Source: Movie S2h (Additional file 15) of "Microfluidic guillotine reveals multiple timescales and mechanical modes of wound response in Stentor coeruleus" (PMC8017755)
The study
The authors cut Stentor, a large single-celled ciliate covered in cilia, with a microfluidic guillotine. They follow how the fragments respond, with and without two chemicals chosen from earlier reports: nickel chloride (NiCl2), as an inhibitor of cilia motion, and potassium iodide (KI), as an inhibitor of contraction of the myonemes (contractile fibres).

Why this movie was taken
To compare the body cilia of wounded cells across treatments; a companion movie shows unwounded cells. Three panels are stacked: top, PSW (pasteurized spring water, untreated control); middle, NiCl2-treated; bottom, KI-treated. The images are high-speed transmitted light in greyscale, with no fluorescent marker. The printed clock runs from 0 to 497 ms over 301 frames, about 1.7 ms per frame. Scale bar 20 µm. The cutting regime and time since wounding are not stated for this movie.

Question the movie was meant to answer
What do the body cilia of wounded cells do in each of the three conditions, and do the conditions differ?

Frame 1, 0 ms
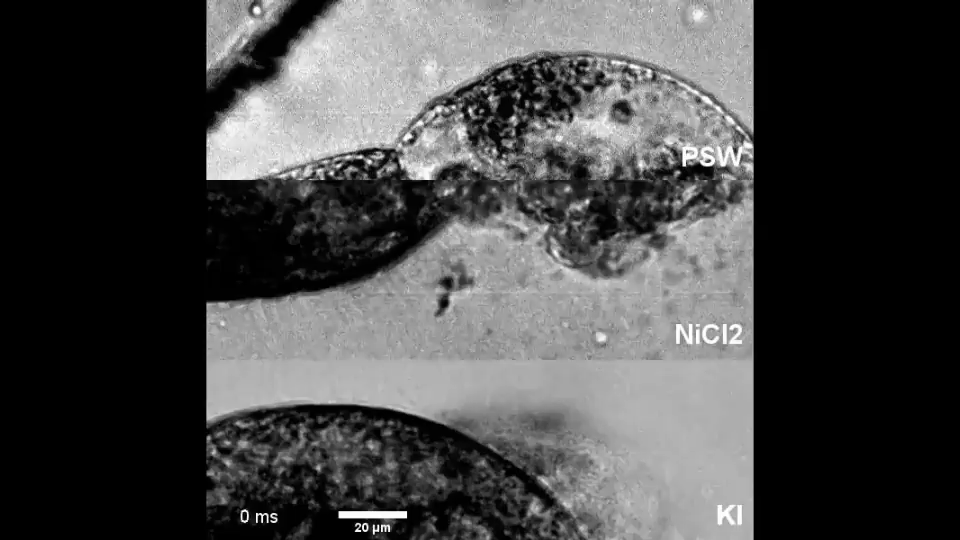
Each panel shows the edge of a wounded Stentor, a single giant cell whose cortex carries lengthwise rows of body cilia. In ciliates generally, dynein motors slide the microtubules inside each cilium to drive its beat, typically at tens of cycles per second, and neighbours beat slightly out of phase so that waves travel along the rows. Beneath the cilia lie microtubule bundles and the myonemes, calcium-triggered fibres that shorten the cell. A cut opens the membrane, letting cytoplasm out and calcium in, so cilia and myonemes could both be affected, and both could help the cell close or shed damage. Half a second at 1.7 ms per frame should capture several beats, enough to ask whether nickel stops them and whether KI spares them.

At the start, the untreated cell has a thin, continuous cortex around granular cytoplasm and a pale, probably vacuolated region, with a sharp notch between two lobes. The nickel-treated cell has a smooth, dense body beside a ragged lobe and loose fragments, probably spilled cytoplasm. The KI-treated cell has a smooth margin with diffuse granular material outside it, either extruded cytoplasm or something out of focus. Individual cilia are hard to resolve along any margin, and one frame cannot show whether they beat.

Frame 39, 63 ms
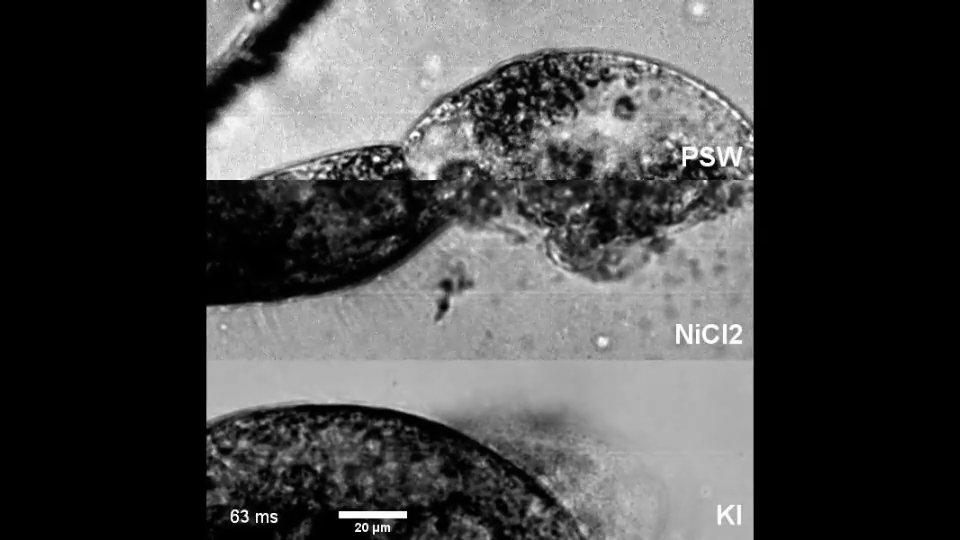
In the nickel-treated cell, the body cilia appear to stand still. Fine, straight hairs project 10 µm or more from the dense body and keep their spacing and angle through these 63 ms, long enough for most of a beat. Nickel is reported to stop ciliary beating in Stentor by inhibiting axonemal dynein [PMC11018760], so arrest is the likely reading. The cell and its loose debris shift together by about 1 µm, which is drift.

The untreated cell's cilia move. Beside the main notch, a hair about 7 µm long stands up near 10 ms, leans away from the notch by 17–30 ms and is upright again by 38–45 ms. Several neighbours appear and fade around it, as cilia bending through a beat would.

The KI-treated cell also has a moving cilium: next to the granular material outside the cortex, the tip of a faint hair travels about 4 µm along the margin between 23 and 43 ms. No cell visibly contracts.

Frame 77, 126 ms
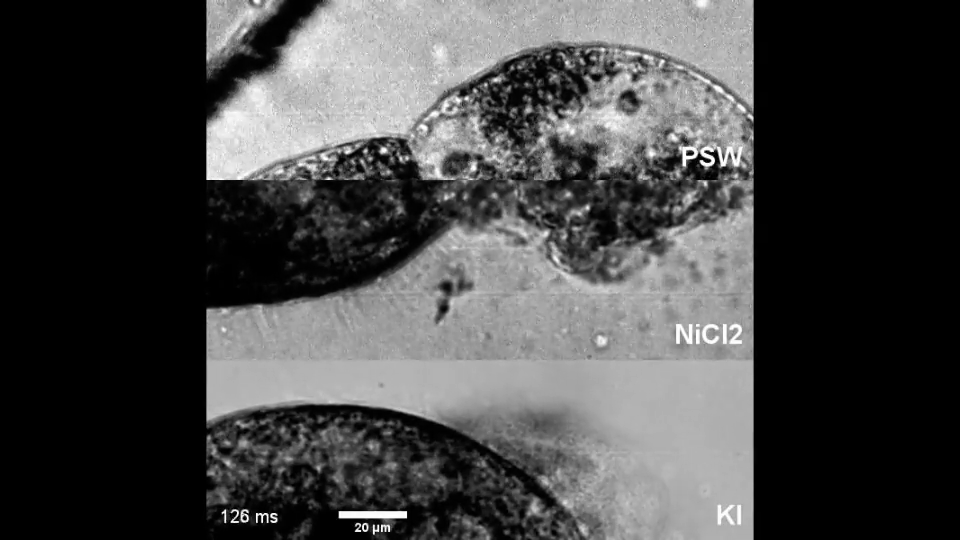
The KI-treated cell's body cilia are beating. Next to the granular material, cilia tips sweep along the cortex from about 80 ms onward, covering several micrometres in tens of milliseconds and moving away from the granules. The water beside them moves the same way: a speck 7–8 µm outside the cortex travels about 4 µm along the margin in 63 ms (roughly 65 µm/s), while the cell stays put and a ring-shaped particle farther off barely shifts. Coordinated strokes could drive such flow.

The untreated cell's cilia repeat their movement. Several short hairs stand upright beside the main notch at 68–80 ms, then shrink by about 90 ms to low points near the cortex, probably because they bend over or leave focus.

The nickel-treated cell gives the contrast: its cilia stay straight and evenly spaced, and particles nearby barely move.

The untreated cell shifts about 3 µm. A nearby speck moves along with it, so flow or drift is likely, though swimming is not excluded.

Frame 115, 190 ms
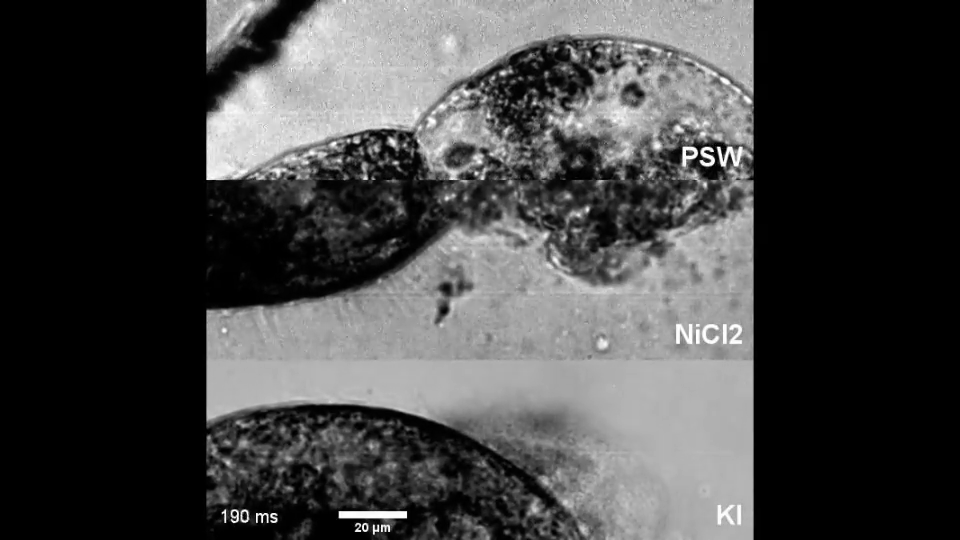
The KI-treated cell keeps beating and pumping. A slender hair beside the granular material leans along the cortex and shows clearly at 183–190 ms, and the speck runs on in the same direction at about the same pace, another 4 µm or so in 64 ms, while angling in to 4–5 µm from the cortex. The ring-shaped particle farther out barely shifts, so the flow seems confined near the cell, as expected if cilia drive it.

The nickel-treated cell's cilia keep their straight posture and spacing, and its debris hardly moves. That stillness has lasted nearly 190 ms, which favours arrest over a pause between strokes, although Stentor body cilia are known to beat intermittently [PMC7017328].

The untreated cell's cilia are harder to follow here: short hairs lean over the cortex beside the notch around 130–150 ms and then fade. Its main notch advances about 3 µm and its inner body about 2 µm. The dark strip nearby shares only part of this motion and does not slide sideways with the cell, so local flow or ciliary thrust may add to a common drift.

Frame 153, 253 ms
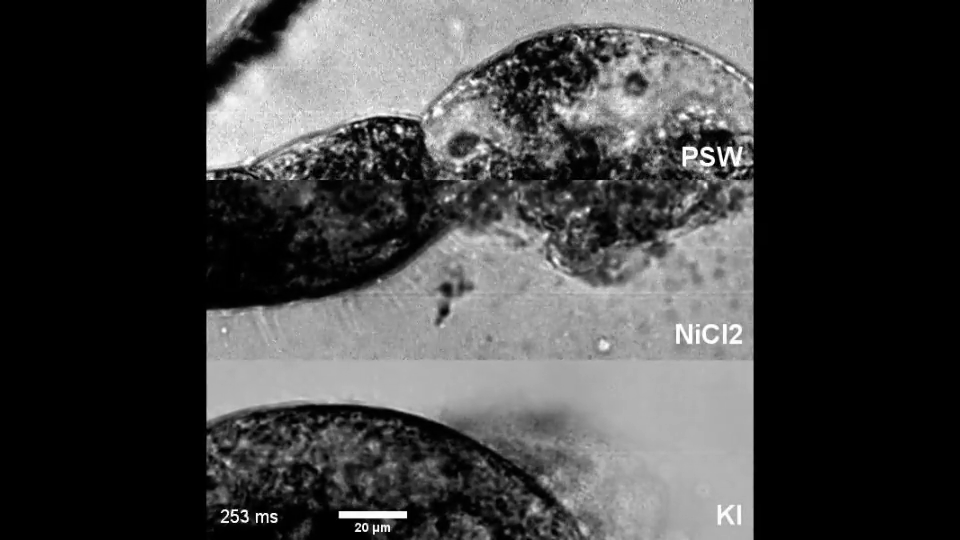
The untreated cell now shows a ciliary stroke from start to finish. As the cell moves about 4 µm further into view, its cortex turns out to have a second sharp cleft, where a bundle of cilia first lies against the flank of the middle lobe (206–212 ms). The bundle rises by 216–222 ms, swings through the upright and leans over the smaller lobe by 232–239 ms, then fades as a new stub appears on the starting side. A swing of roughly 70° in 25–30 ms about a fixed base means active bending, because passing debris would not pivot. The cleft could be a fold left by cutting or contraction, or a boundary with another fragment.

The KI-treated cell is still pumping: its speck travels another 5 µm and closes to about 2 µm from the cortex, while a tuft of cilia rises at the edge of the granular material near 247 ms.

The nickel-treated cell's cilia hold their posture for about 250 ms now, as expected if beating is arrested.

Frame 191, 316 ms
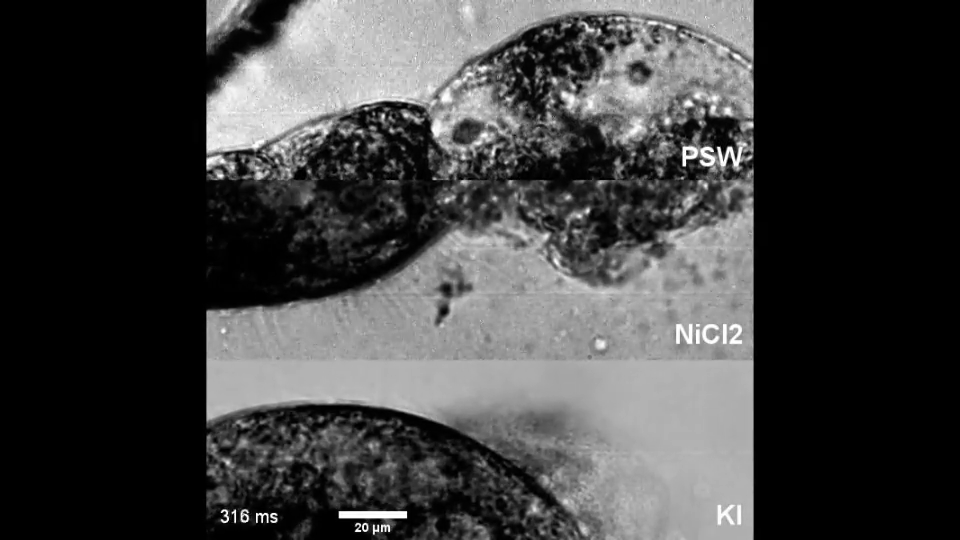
The untreated cell's cilia beat again at the second cleft. The bundle lies back toward the middle lobe around 255–269 ms, rises through the upright near 280–290 ms, leans over the smaller lobe by 299–305 ms and is returning to the middle lobe by 316 ms. This stroke starts about 65 ms after the previous one, as a repeated beat would.

The KI-treated cell's tuft beats too: its tips sweep about 10 µm along the margin between 245 and 300 ms, and the speck travels the same way until it reaches the cortex, at close to 60 µm/s. Cilia and water moving together strengthen the case that the cell drives this flow.

The nickel-treated cell's clearest cilia keep their straight posture, and nearby debris barely moves, so arrest remains the best reading.

The untreated cell advances another 4–5 µm. Its granules between the clefts change pattern more than its outline does, exposing a paler zone and a rounded dense mass, so it is probably rolling as it moves.

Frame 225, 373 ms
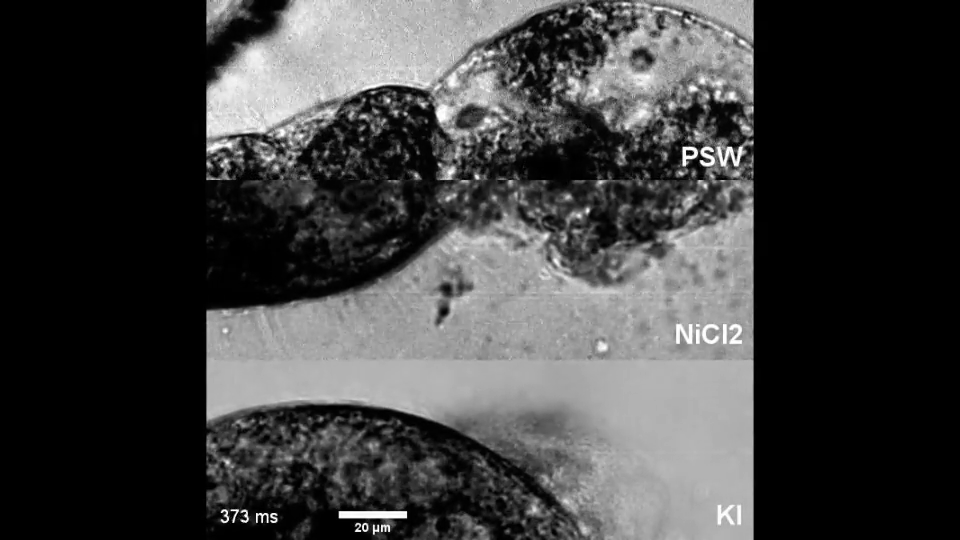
The untreated cell's cilia make a third clear stroke at the second cleft. The bundle lies along the middle lobe at 319–342 ms, fans upward at 345–355 ms and leans over the smaller lobe by 362–372 ms. From 337 to 365 ms a dark dot on the middle lobe moves about 5 µm along the cortex toward the second cleft (around 170 µm/s relative to the cell), the same way as the stroke. It may be a particle swept by the cilia, or the bent end of a cilium.

The KI-treated cell's tuft starts another sweep at about 325 ms, and its tips are still running along the margin at 373 ms.

The nickel-treated cell's clearest cilia remain straight beside nearly motionless debris, for about 370 ms now.

The untreated cell advances 4–5 µm, and its two clefts come about 2–3 µm closer, perhaps because the lobes roll or overlap. A myoneme contraction shortens a whole control cell within about 36 ms in another movie of this study, so this gradual change is unlikely to be one.

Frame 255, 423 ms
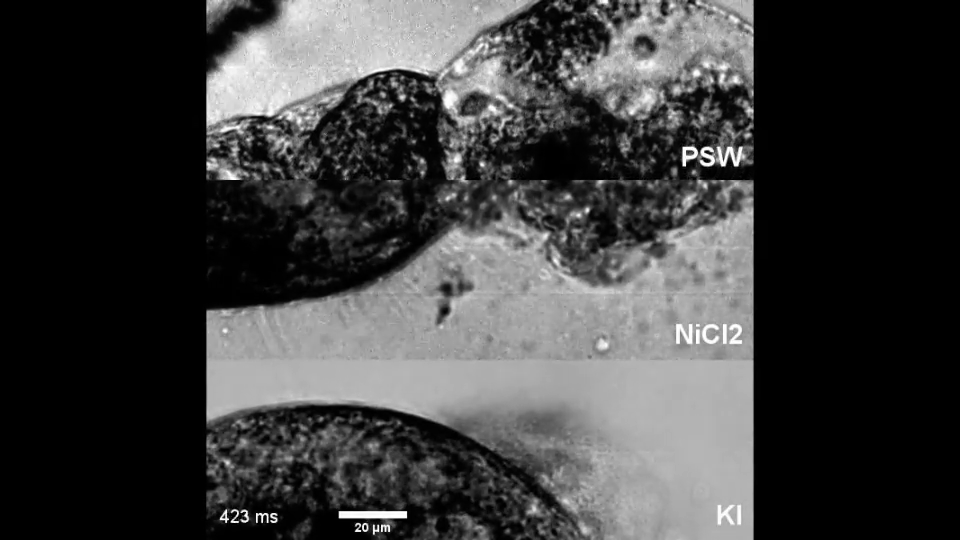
The untreated cell's cilia swing back and begin a fourth stroke at the second cleft. After fading around 375–398 ms, the bundle lies bright along the middle lobe at 405–412 ms and stands up by 418–422 ms. Strokes at this cleft begin about 65–75 ms apart, so this bundle beats roughly 13–16 times per second.

The KI-treated cell's cilia finish one sweep near 390 ms, with slender hairs leaning along the cortex, and a dark tuft stands again at the granular edge by 415–422 ms, ready for the next. The interval between those sweeps is about 100 ms.

The nickel-treated cell's clearest cilia remain straight beside motionless debris, now for about 420 ms.

The untreated cell keeps moving about 4 µm per 50 ms, and its middle lobe is probably rolling as well. The lobe's dense, granular cytoplasm gains a rounder, sharper edge beside the paler zone under the thin cortex. The change is gradual, favouring rotation through focus over a rapid myoneme twitch, although slow bulging of soft cytoplasm could look similar.

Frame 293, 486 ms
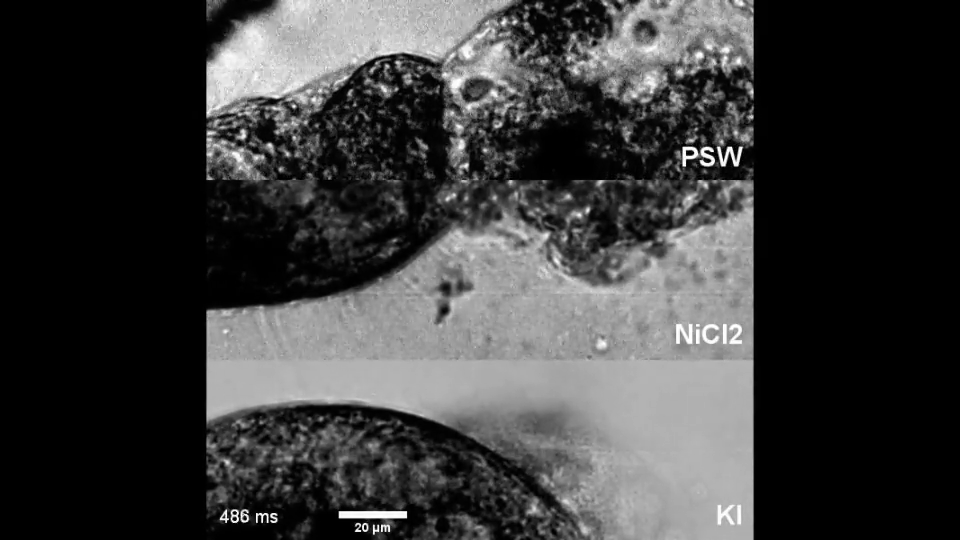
The untreated cell's cilia complete the fourth stroke: the bundle at the second cleft leans over the smaller lobe by 432–438 ms, fades, and lies back along the middle lobe at 478–485 ms, about 70 ms after it last did so. Short hairs also stand out from the middle lobe's crest around 442–458 ms, so beating is not confined to the cleft.

The KI-treated cell's cilia sweep once more along the cortex between about 425 and 470 ms. The cell itself holds its shape and place.

The nickel-treated cell's clearest cilia keep their posture beside motionless debris, for about 485 ms now. A few others have faded without a sweep, probably through focus or compression.

The untreated cell advances about 5 µm with its lobes still rolling slightly. The lower flank of the middle lobe's dense cytoplasm, sharply rounded at 423 ms, blends into the neighbouring granules, and a pale, perhaps vacuolated area enters view in the smaller lobe. An edge that sharpens and then softens favours rotation through focus over bulging.

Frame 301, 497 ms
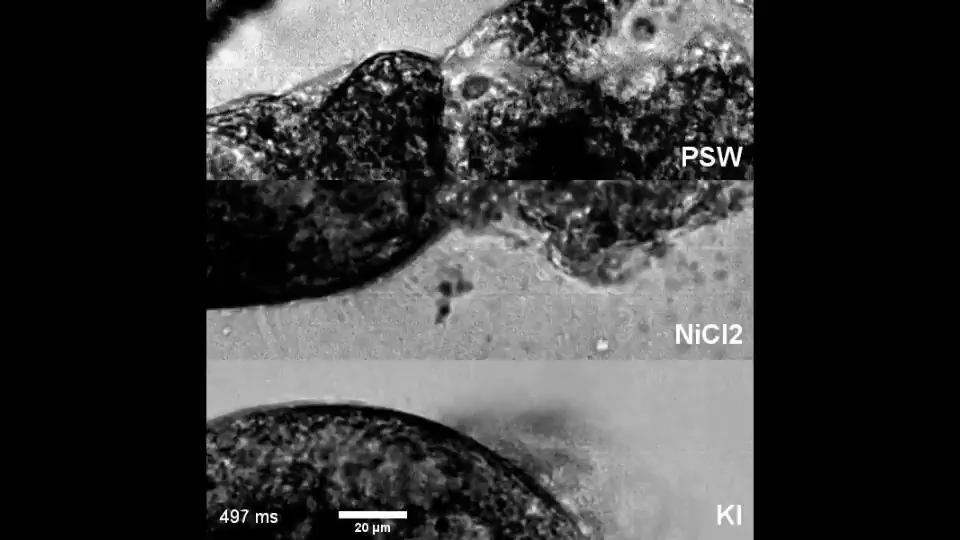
The wounded cells show no new behaviour in these last 11 ms. The untreated cell's bundle still lies low along the middle lobe, before its next swing, while the cell moves about 1 µm. The abrupt coarsening of granules in the final frame is a compression effect, not cytoplasmic rearrangement.

The nickel-treated cell's clearest cilia hold the posture they had at the start, so arrest lasts essentially the whole half second. That would span several beats at the rate of the other two cells and fits nickel blocking dynein, although a natural pause or wounding itself could contribute. The KI-treated cell stays in place with its shape unchanged.

Across the movie, the untreated and KI-treated cells both have cilia that sweep repeatedly, and the nickel-treated cell has cilia that do not. The clear strokes come from one bundle or tuft per cell, so beat rates in control and KI cannot be ranked. No cell visibly contracts, so KI's effect on myonemes is untested here.

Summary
Stentor is a single giant cell. Dynein motors bend the body cilia along its cortex to swim and move water, while calcium-triggered myonemes shorten it. Cutting could disturb both systems.

The untreated wounded cell's cilia beat. One hair beside its main notch leans and straightens within the first 45 ms, and a bundle at its second cleft pivots from the middle lobe over to the smaller lobe again and again (upright near 222, 285, 355 and 422 ms). Its strokes begin about 65–75 ms apart.

The KI-treated cell's cilia beat as well. A tuft beside the granular material sweeps along the cortex in strokes of about 50–60 ms (from about 80, 245, 325 and 425 ms). A speck travels the same way at roughly 60–70 µm/s from 63 ms until it reaches the cortex near 315 ms, while a more distant particle barely shifts.

The nickel-treated cell has straight hairs 10 µm or more long that keep their posture throughout, and debris beside them barely moves.

The untreated cell travels nearly 30 µm. Much of this is drift shared with a dark strip nearby, but the cell also slides sideways relative to the strip, along with a nearby speck, so local flow is likely and ciliary thrust is possible. Its lobes probably roll throughout. No cell visibly contracts.

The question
This movie answers the main question. In the wounded control and KI-treated cells, body cilia sweep repeatedly; in the nickel-treated cell, the visible cilia do not sweep for about half a second. The companion movie of unwounded cells shows the same split: cilia move all along the margin in control and KI, and almost no motion appears with nickel. So nickel arrest does not depend on wounding, and neither wounding nor KI abolishes beating. This agrees with reports that nickel inhibits ciliary beating in Stentor through axonemal dynein [PMC11018760]. Beat rates cannot be ranked: the control bundle repeats every 65–75 ms and the KI tuft every 80–100 ms where successive sweeps are visible, but each comes from one site in one cell over few cycles. Stentor body cilia can beat intermittently [PMC7017328], so half a second alone cannot fully exclude a pause with nickel.

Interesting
1. The nickel-treated cell's cilia stand extended at similar angles. Nickel may lock dynein at one phase of the stroke, or unpowered cilia may rest this way. Confidence in the shared posture is moderate, in the cause low. Test: add and wash out nickel during high-speed imaging, and compare the angles with those after other dynein inhibitors.

2. The KI-treated cell's clearest strokes run along the cortex away from the granular material, and the speck goes the same way. If the material is spilled cytoplasm, these cilia could be moving water past the wound. Confidence in the shared direction is moderate, in a role for clearance low. Test: track beads and debris around matched wounds in control, KI and nickel, scoring closure.

3. The untreated cell's cilia beat right up to its second cleft, so the cortex there is still working. The cleft could be a fold, touching fragments or a healed edge, and the dense cytoplasm set apart from the cortex beside it (316–423 ms) may be exaggerated by rolling. Confidence in the beating is high, in the nature of the cleft low. Test: image membrane and cortical microtubule labels in three dimensions after cutting.

